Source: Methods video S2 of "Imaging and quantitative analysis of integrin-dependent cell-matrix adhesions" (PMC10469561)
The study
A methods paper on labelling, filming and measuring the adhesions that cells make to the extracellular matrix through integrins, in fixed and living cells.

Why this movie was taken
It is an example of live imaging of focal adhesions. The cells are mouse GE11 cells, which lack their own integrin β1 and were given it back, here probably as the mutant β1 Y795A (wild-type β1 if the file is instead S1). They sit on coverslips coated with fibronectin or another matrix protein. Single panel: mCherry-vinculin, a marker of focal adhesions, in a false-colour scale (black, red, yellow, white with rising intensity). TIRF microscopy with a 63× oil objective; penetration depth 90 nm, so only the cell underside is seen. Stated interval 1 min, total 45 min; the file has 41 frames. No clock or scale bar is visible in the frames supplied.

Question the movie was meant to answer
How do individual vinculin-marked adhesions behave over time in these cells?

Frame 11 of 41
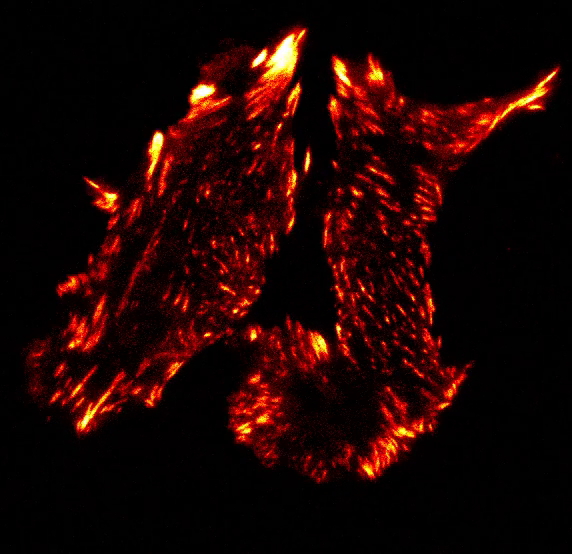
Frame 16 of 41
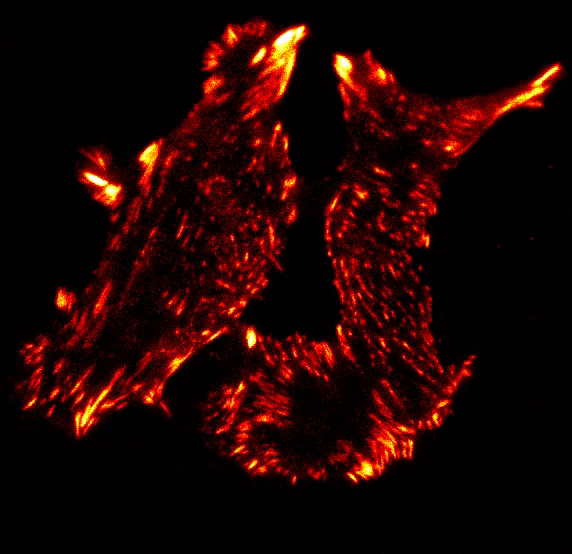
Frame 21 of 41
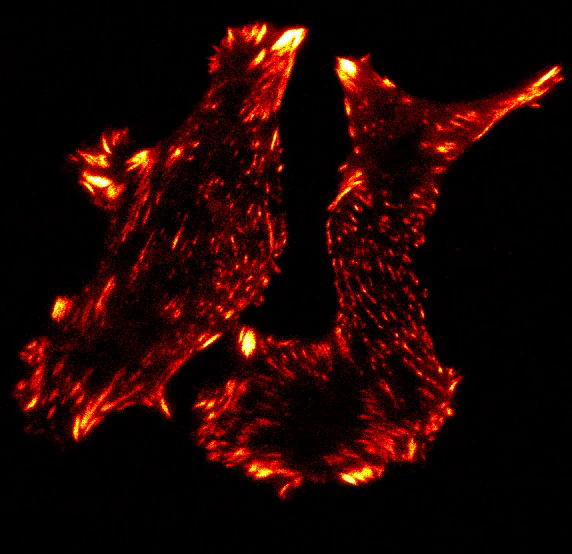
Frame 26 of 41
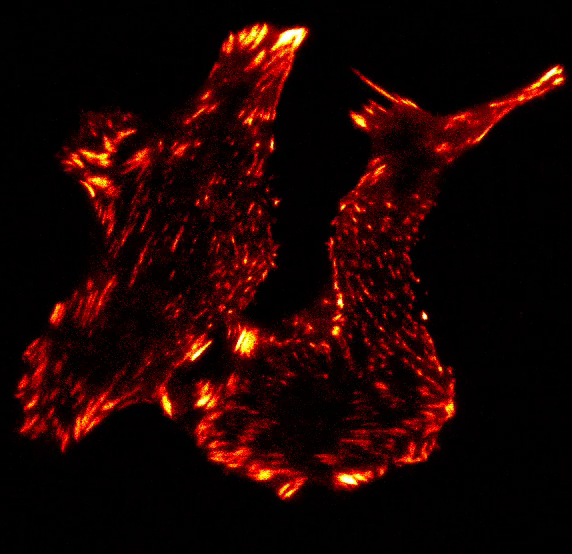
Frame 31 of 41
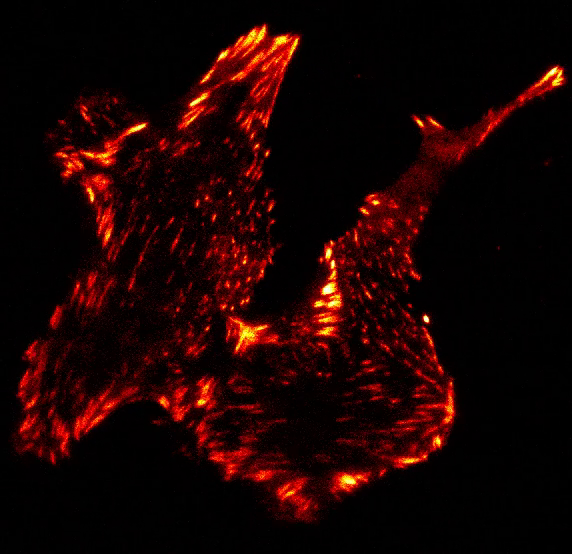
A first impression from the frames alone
Bright adhesions form in facing pairs on both sides of a separating contact, then change as the gap refills. Seen: as the link at the cleft's lower end thins, a spot at the lobe end of that link (about frames 11-13) grows into the lobe's saturated corner adhesion. By about frames 20-26 a bright adhesion on the left cell faces it. Below, the tip of the left cell's concave margin and the nearest lobe adhesion form a second facing pair. When the gap fills (about frames 26-33) the left cell's members fade, while the lobe's corner adhesion persists and splays. The notes describe the members but not the pairing or the corner adhesion's origin at the old link. Inference: residual junctional or membrane tethers could load both sides, or both cells could focus tension where their concave arcs end. The asymmetric fate may reflect one edge sliding under the other.

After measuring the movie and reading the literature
Facing cell anchors grow, then mostly fade
In one pair of cells, four bright anchoring spots grew on facing edges and three faded within minutes of the cells meeting, but half of the other bright spots faded just as fast, so ordinary turnover explains this and no pull across the gap is needed.

The first reader saw real adhesions in a mistaken setting. In one pair of cells, four bright vinculin adhesions face each other at two sites. C, at the lobe corner, begins at the base of the cell-cell link at frames 9-10 and reaches about 360 px by frame 23; L1 faces it. Below, L2 (tip of the left concave margin) and R2 (nearest lobe adhesion) appear at frames 19-21.

They do not mark two sides of a separating contact. At the upper site a dim connection persists in all 41 frames. At the lower site the gap is open from frame 1 and narrows until it closes at frame 26, so L2 and R2 grow between approaching edges. Nor does fate split by cell: L1, L2 and R2 fade after frames 25-27; C lasts longer, then weakens too.

Two controls limit any causal claim. First, L1 fades while the dark gap beside it widens slightly, so filling of the gap fits only L2 and R2. Second, from frame 25 to 31, 3 of 4 facing adhesions fall to about a third of their signal, but so do 4 of 8 bright adhesions elsewhere. Fast fading is common in this movie, which the paper itself shows as an example of turnover.

Tethers fit poorly. C and L2 lie nearly across the line to their partners, and no connected bridge is visible in the lower gap through frame 24, although the gap brightens slightly at frames 22-24 and TIRF misses raised membrane. Bright adhesions without a partner are common: ten of twelve at frame 22.

L2 and R2 do rise and fall together (r=0.97, steps 0.87), beyond 342 pairs of other transient adhesions. But L1-C does not, and two unpaired lobe sites follow L2 nearly as well.

The best account is ordinary turnover at cell corners, arc ends and advancing margins. L1 lies along its edge within 2 degrees; L2 does so at frame 20 only; C and R2 do not consistently. For L2 and R2, growth before contact and loss after it also match PMC5988567, where adhesions grow before collision and vanish from 30 s after. Whether contact caused the loss here is untested; no membrane, cadherin, actin or force signal was recorded.

In the sister movie a spike approaches a cell without a bright facing adhesion, but they never touch. Figures 4, 5 and the graphical abstract, and the passages read, do not report the event. With one cell pair, this is a modest example of known behaviour.

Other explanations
1. Tethers or residual junctions load both sides (first reader). For: a dim link joins left cell and C in 41 of 41 frames; L2-R2 synchrony; gap brightness rises from 3-4 to 6, 8 and 14 at frames 22-24 against a background of about 2, so some dim material enters just before contact. Against: no connected bridge in the lower gap through frame 24 (bottleneck 4-8, background); C and L2 lie nearly across the pair line; L1-C not synchronous; unpaired sites follow L2. TIRF at 90 nm misses raised tethers. About 10% for the upper pair, 5% for the lower.
2. One edge slides under the other. For: left members vanish from the TIRF layer. Against: R2 on the lobe vanishes too, and L1 fades beside an open gap. One colour cannot show overlap. About 5%.
3. Contact-triggered loss at all four sites. For: timing at L2-R2; PMC5988567. Against: L1, C and the off-site control. About 10%.
4. Focus, bleaching or display artefact. For: traces step up at frame 25; bright signal falls with time. Against: synchrony survives normalisation and removal of frame 25; neighbours differ. Under 5%.
5. Facing edges truly enriched. For: in the eight frames where segmentation worked (13-17, 19, 20, 24) the bright fraction is 2.7-3.9 times the free band on the left and 1.6-5.6 times on the right. Against: much of that band is these same adhesions and concave corners; one cell pair. Not separable here from the best account.

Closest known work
Nearest: PMC5988567 (opened at search passages; neural crest contact inhibition of locomotion). Same as L2-R2: cell-matrix adhesions grow before collision and disappear near the contact from 30 s after. It also reports their increase near a former contact on separation and persistence at the periphery. Differs: neural crest, FAK/paxillin/vinculin labels, force and cadherin/Src/FAK tests. Left as new: only matched timing of one facing pair, in one movie.
PMC9385638 (opened at search passages; junction shape in patterned cell pairs): adhesions appear in its summary diagram; nothing found on facing pairs.
PMC4552721, PMC4398973, PMC10482382, PMC12527913: abstracts only; force changes on contact, and adhesion or actin at curved edges.

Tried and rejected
- My own first account, that contact made three of four adhesions fade: rejected after the off-site control (4 of 8 fade as much) and the open gap beside L1.
- All members lying along their own edge: holds for L1 only, partly L2.
- Watershed facing versus free enrichment: failed in frames 18, 21-23 and 25-28.
- Raw correlations: every member pair correlated, so null pairs were built.
- A straight L1-C profile looked dark; the connected-path test shows the link persists.
- mmc1 as a contact control: no contact forms.
- Searches for paired adhesions, adhesions at opening junctions, and GE11 or Y795A contact: no close match in the titles and openings returned.

